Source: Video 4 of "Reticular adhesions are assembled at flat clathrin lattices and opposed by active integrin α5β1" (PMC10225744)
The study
The authors use cultured human U2Os cells to study how two structures on the substrate-facing membrane relate to each other: flat clathrin lattices (large, long-lasting clathrin structures) and reticular adhesions (adhesions containing integrin αvβ5 that lack the usual focal adhesion markers).

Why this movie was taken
New reticular adhesions rarely form spontaneously, so cells on glass were treated for 15 min with Cilengitide, an integrin αvβ5 inhibitor (10 µM in the caption; the methods say 1 µM for washouts), then washed and filmed live by TIRF microscopy, which shows only the cell surface near the glass. Both proteins are tagged at their own genes: AP2-GFP, a clathrin adaptor that marks clathrin structures, and integrin β5 (ITGB5)-mScarlet. Green is presumably AP2 and magenta ITGB5; the colours are not stated in the text. Single merged panel, a small cropped region; one frame every 30 s, clock from 0.0 to 24.0 min. No scale bar is visible.

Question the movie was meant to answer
After the inhibitor is washed out, how do the AP2 and integrin β5 signals change over time, and how do they relate to each other in space?

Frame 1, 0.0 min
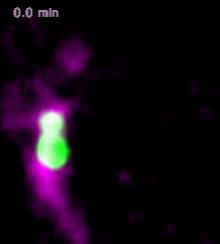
At the membrane facing the glass, this U2Os cell uses two neighbouring systems. Integrin αvβ5 binds vitronectin, typically adsorbed from serum, and clusters into reticular adhesions. AP2 links the membrane and cargo receptors to clathrin, which builds either short-lived endocytic pits or flat, persistent lattices. β5 is known from other work to bind clathrin adaptors, so a flat lattice could hold integrin in place, and ligand-bound integrin could in turn keep the lattice from curving and budding. Cilengitide mimics the RGD motif and blocks ligand binding, so washing it out lets αvβ5 re-engage the substrate and shows where adhesion begins again relative to AP2.

At the start of the recording, the cell has one dominant, two-lobed AP2 assembly, already rich in ITGB5 across one lobe and along one side of the other, while the opposite edge is mostly AP2 alone. ITGB5 also continues beyond AP2 as a tapering band and weaker patches, so the integrin is not confined to clathrin. This may be adhesion that survived the drug or integrin already regrouping; one frame cannot decide. The two lobes suggest a large lattice or two adjoining structures, and only persistence will distinguish these from ordinary pits. Elsewhere the membrane has only faint ITGB5 spots without detectable AP2.

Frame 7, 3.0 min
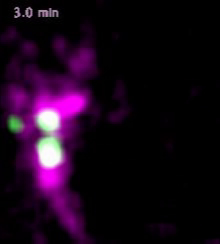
The cell is concentrating integrin αvβ5 at and beside its AP2 sites. ITGB5 dips at 0.5 min and then roughly doubles everywhere by 1.5 min, weak patches far from AP2 included, so a change in membrane–glass distance or detection may contribute to that jump. What lasts is local: at 3.0 min the weak lower band is back near its starting level, while ITGB5 stays intense over the lower AP2 lobe and in a patch that, from 1.5 min, grows out from the upper lobe into membrane without AP2. Released from Cilengitide, αvβ5 is probably being captured there from a mobile membrane pool as it rebinds vitronectin.

The upper AP2 is mostly lost by 1.5 min and returns at the same place by 2.5 min, consistent with budding or disassembly followed by renewed assembly on integrin-rich membrane, where β5 may help recruit adaptors. By 3.0 min the lobes are nearly separate and the lower is smaller, favouring two adjoining structures over one large lattice. Small AP2 spots come and go nearby, as ordinary endocytic pits would; most have little ITGB5, though one at 2.0 min overlaps some.

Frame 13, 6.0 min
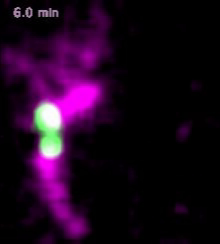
The cell is extending its integrin αvβ5 adhesion outward from a persistent clathrin site. The ITGB5 arm beside the upper AP2 lobe lengthens away from it, and the weaker band below the lower lobe brightens into a more continuous, beaded strand. Little AP2 follows either extension, so the enlarging adhesion does not need clathrin along its length. Probably αvβ5 is captured at the margins as it rebinds ligand, although integrin flowing out of the AP2 sites is also possible.

The lower lobe keeps its AP2 throughout while changing size, and its endurance favours a flat lattice over an ordinary pit. The upper lobe shrinks sharply at 5.5 min and refills by 6.0 min while the lower one stays bright, arguing against lost focus and for local AP2 turnover, perhaps repeated budding at an integrin-held site. By contrast, the neighbouring ITGB5-poor AP2 spots vanish by 5.0 min, as transient pits would.

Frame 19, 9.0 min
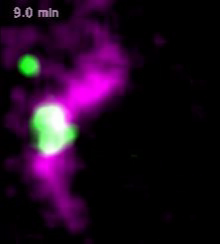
The cell keeps its clathrin site in place and is now enlarging it, while the attached αvβ5 adhesion spreads outward. Both AP2 lobes persist through the interval, touching at 7.5 min, parting at 8.0 min, then forming one broad assembly by 9.0 min. The case for two separate structures is therefore weaker: these may be domains of one lattice whose AP2-poor gap fills and empties, although two coats closer than the resolution limit would look similar. A new AP2 bulge with little ITGB5 appears on its side at 9.0 min, perhaps a pit starting at the lattice edge or fresh lattice growth.

The upper ITGB5 arm reaches farther and broadens into a weaker meshwork without AP2, consistent with αvβ5 engaging new substrate. The lower strand fluctuates and ends dimmer, staying brightest beside AP2, so its distal integrin is probably less firmly retained. An isolated AP2 spot seen only at 6.5 min contrasts with the lasting site; the one appearing at 9.0 min cannot yet be classified.

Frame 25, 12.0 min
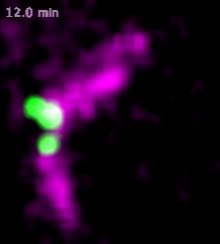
The cell is consolidating its αvβ5 adhesion into strands that run away from a clathrin site that stays put. The diffuse upper ITGB5 meshwork resolves by 10.0 min into the bright arm plus a second, thinner strand, which reaches farther out by 12.0 min. The lower strand becomes brighter and more continuous, peaking away from AP2, which weakens my idea that its distal integrin is poorly retained. Probably αvβ5 is now held by ligand and by its own clustering, without needing clathrin alongside.

Both AP2 lobes shrink together at 10.5 min and recover by 11.0 min while ITGB5 stays bright. Shared partial coat loss is possible, but an AP2-channel intensity dip could look the same, so this is weak evidence for turnover. The lobes separate again by 11.5 min, leaving one lattice or two unresolved. The earlier side bulge is gone by 9.5 min, favouring a transient coat; another ITGB5-poor bulge appears on the upper lobe at 12.0 min. Isolated AP2 spots last about a minute or less, as short-lived pits would.

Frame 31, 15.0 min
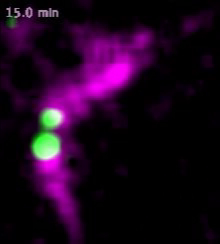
The cell now cycles clathrin coats around the edge of an adhesion that itself stays in place. The ITGB5-poor bulge on the upper AP2 lobe is gone at 12.5 min, returns faintly at 13.5, is bright at 14.0 and gone again by 14.5, so the lattice margin probably acts as a repeated nucleation site for pits. A large AP2 spot appears beside the upper ITGB5 arm at 13.0 min; AP2 is dim and slightly displaced there at 13.5 and 14.0, brighter at 14.5 and absent at 15.0, which looks more like successive coats than one lasting structure. Coats also form along the lower strand, where AP2 had been scarce: one lies just beyond the lower lobe at 12.5 and 13.0 min, and another farther out at 13.5, all gone by 14.0.

The upper lobe nearly loses its AP2 at 13.0 min and recovers by 13.5 while the lower stays bright, again favouring independently regulated coats or domains. ITGB5 does not fall with these AP2 losses: the upper arm remains dense, and the lower strand keeps its length although its far part dims slightly. Ligand binding and integrin clustering probably maintain these strands, while the lasting AP2 site stays at their junction.

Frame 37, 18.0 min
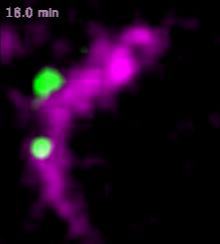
The cell is moving its clathrin off the αvβ5 strand and onto the strand's outer edge, while the adhesion persists beneath. AP2 is already missing from the original upper lobe at 16.0 min; the bright coat seen then lies beside it, in ITGB5-poor membrane where the bulges of 12.0 and 14.0 min had formed, and it is gone by 16.5. A coat also reappears at 15.5 min beside the upper arm, close to where AP2 sat at 13.5 to 14.5, and enlarges. Both are likelier to be reused nucleation sites than a sliding lattice.

The lower AP2 coat was centred on the strand until about 15.0 min; at 15.5 it is small and off-centre, and from 16.5 it occupies only the outer, convex flank, while the ITGB5 strand has not shifted to match. Either the lattice loses its integrin-rich part or a new coat replaces it at the edge. ITGB5 stays where both coats were, as a strand running without a break between the two arms; it does not brighten there, so AP2 loss exposes integrin already present, probably held by ligand and clustering.

The separate fates of the sites support two structures, or at least independent domains. Nearly all AP2 disappears at 17.5 min, then returns at both remaining sites by 18.0; with ITGB5 still bright, a brief AP2-channel dropout is more plausible than synchronized disassembly, and weakens the similar 10.5 min dip as evidence for turnover.

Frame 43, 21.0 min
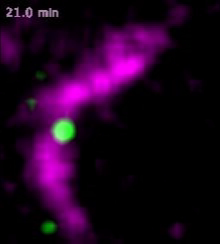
The cell is now keeping its αvβ5 adhesion without the clathrin site that sat at its base from the start. AP2 at the lower site almost disappears at 18.5 min, returns at 19.0 on the strand's outer flank, is gone by 19.5 and shows only a trace at 20.0, while AP2 spots elsewhere stay visible, so this is local coat loss rather than a channel dropout. The site that had lasted longest therefore also turns over. ITGB5 there does not follow it down: the lower arm ends somewhat brighter, and the strand is dense through the bend at 20.0 and 20.5 min, so ligand binding and clustering probably sustain it. A dim residual coat could still go undetected.

Clathrin assembly has become scattered and brief, with AP2 spots appearing along both edges of the strand, mostly for one or two frames, as small endocytic coats would. The upper site fades, reappears at 20.0 min and shrinks again, suggesting repeated nucleation. At 21.0 min a bright AP2 coat forms on the inner side of the bend, partly over ITGB5, and ITGB5 through the bend is weaker in the same frame; the coat might be removing or displacing integrin, but one frame cannot show that, and only persistence would mark it as a new lattice.

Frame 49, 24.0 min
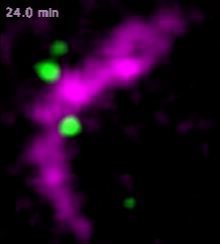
The cell ends the recording with an established αvβ5 adhesion and clathrin turning over along its edges. The AP2 coat at the bend does not persist: it shrinks from 21.5 min, is undetectable at 22.5, then reassembles in nearly the same place and is large again by 24.0. AP2 beside the upper arm remains visible at 22.5, so this is local loss, consistent with budding or disassembly at a reused nucleation site rather than a stable lattice.

Beside the upper arm, AP2 occupies ITGB5-poor membrane from 22.0 min. At 23.5 a brighter coat lies closer to the strand while a dim one remains at the old spot, suggesting successive assembly.

The ITGB5 strand keeps its overall course, with a narrow, weak bend at 22.5, a longer upper end and a dimmer lower arm. Growth from an AP2-rich site followed by separation fits clathrin helping to start this adhesion, with ligand and clustering probably sustaining it. However, both proteins were present at 0 min, so the movie cannot show which came first or prove dependence.

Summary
At the glass-facing membrane, integrin αvβ5 binds ligand and clusters into reticular adhesions, while AP2 helps build clathrin coats that can also hold β5. At 0 min, shortly after Cilengitide washout, a two-lobed AP2 site overlaps ITGB5, and a weaker ITGB5 band already extends beyond it. From 1.5 min the cell builds an ITGB5 arm outward from the upper lobe with little AP2 along it; its bright part about doubles in length between 3 and 9 min, and extension then slows. By 12 min a diffuse ITGB5 meshwork has resolved into strands.

The AP2 lobes fluctuate. The upper one is lost by 16 min. The lower coat sits on the strand until about 15 min, only on its outer flank by 16.5, and is lost by 19.5 with a trace at 20.0. ITGB5 remains at both places, linking the two arms. Later coats are mostly brief and lie along the strand's edges, although one at the bend disappears and reforms between 22.5 and 24 min. Probably clathrin helps concentrate αvβ5 locally, after which ligand binding and integrin clustering sustain the adhesion without a continuous coat.

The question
The movie answers this partly. Spatially, AP2 and ITGB5 overlap at 0 min; ITGB5 then extends beyond AP2 (6 and 12 min), and AP2 ends as separate spots, mostly beside a continuous ITGB5 strand (18 and 24 min). In time, ITGB5 increases and spreads while AP2 at the original site fluctuates, moves to the edge and is lost. The separation is clear. That the adhesion starts at a clathrin lattice is not shown here: both proteins are present in the first frame and the drug period was not filmed. A companion movie of the same washout (Video 3) does catch a start: AP2 becomes bright at 2 min where only weak ITGB5 is seen, and ITGB5 becomes intense there only from about 5.5 min. That favours clathrin arriving before dense integrin at that site, whereas in other cells clathrin and β5 were described as recruited together when such adhesions form de novo (PMC10920918). Neither movie proves dependence, and saturated signal limits intensity comparisons.

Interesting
1. AP2 repeatedly disappears and returns at nearly the same place: the upper lobe (1.5–2.5 min), its outer side (12, 14 and 16 min) and the bend (22.5–24 min). Membrane on or beside the adhesion may be a reused coat-nucleation site. The return is clear, the cause uncertain. In HeLa cells, plaques released from the substrate by Cilengitide break into dot-like coats (PMC6148028), so budding is possible. Faster TIRF with dynamin and clathrin markers could separate budding from disassembly.

2. Late AP2 coats often sit at the adhesion's edge, in ITGB5-poor membrane (16, 18 and 24 min), and the lower coat goes from the strand's middle to its flank around 15–16.5 min. Tight adhesion may hinder coat curvature, or edges may recruit adaptors. I am moderately sure of the pattern in this one site. Comparing coat positions with randomised positions across many cells, and testing β5 mutants that cannot bind adaptors, would help.

3. A weak ITGB5 meshwork precedes the upper strands (9–12 min), and the upper end again looks branched at 24 min. Integrin may explore new membrane diffusely before clusters stabilise, although membrane–glass distance could contribute. Confidence is low to moderate. Single-molecule tracking or photoactivation of ITGB5, with a membrane reference, could distinguish local capture from flow out of the AP2 site.

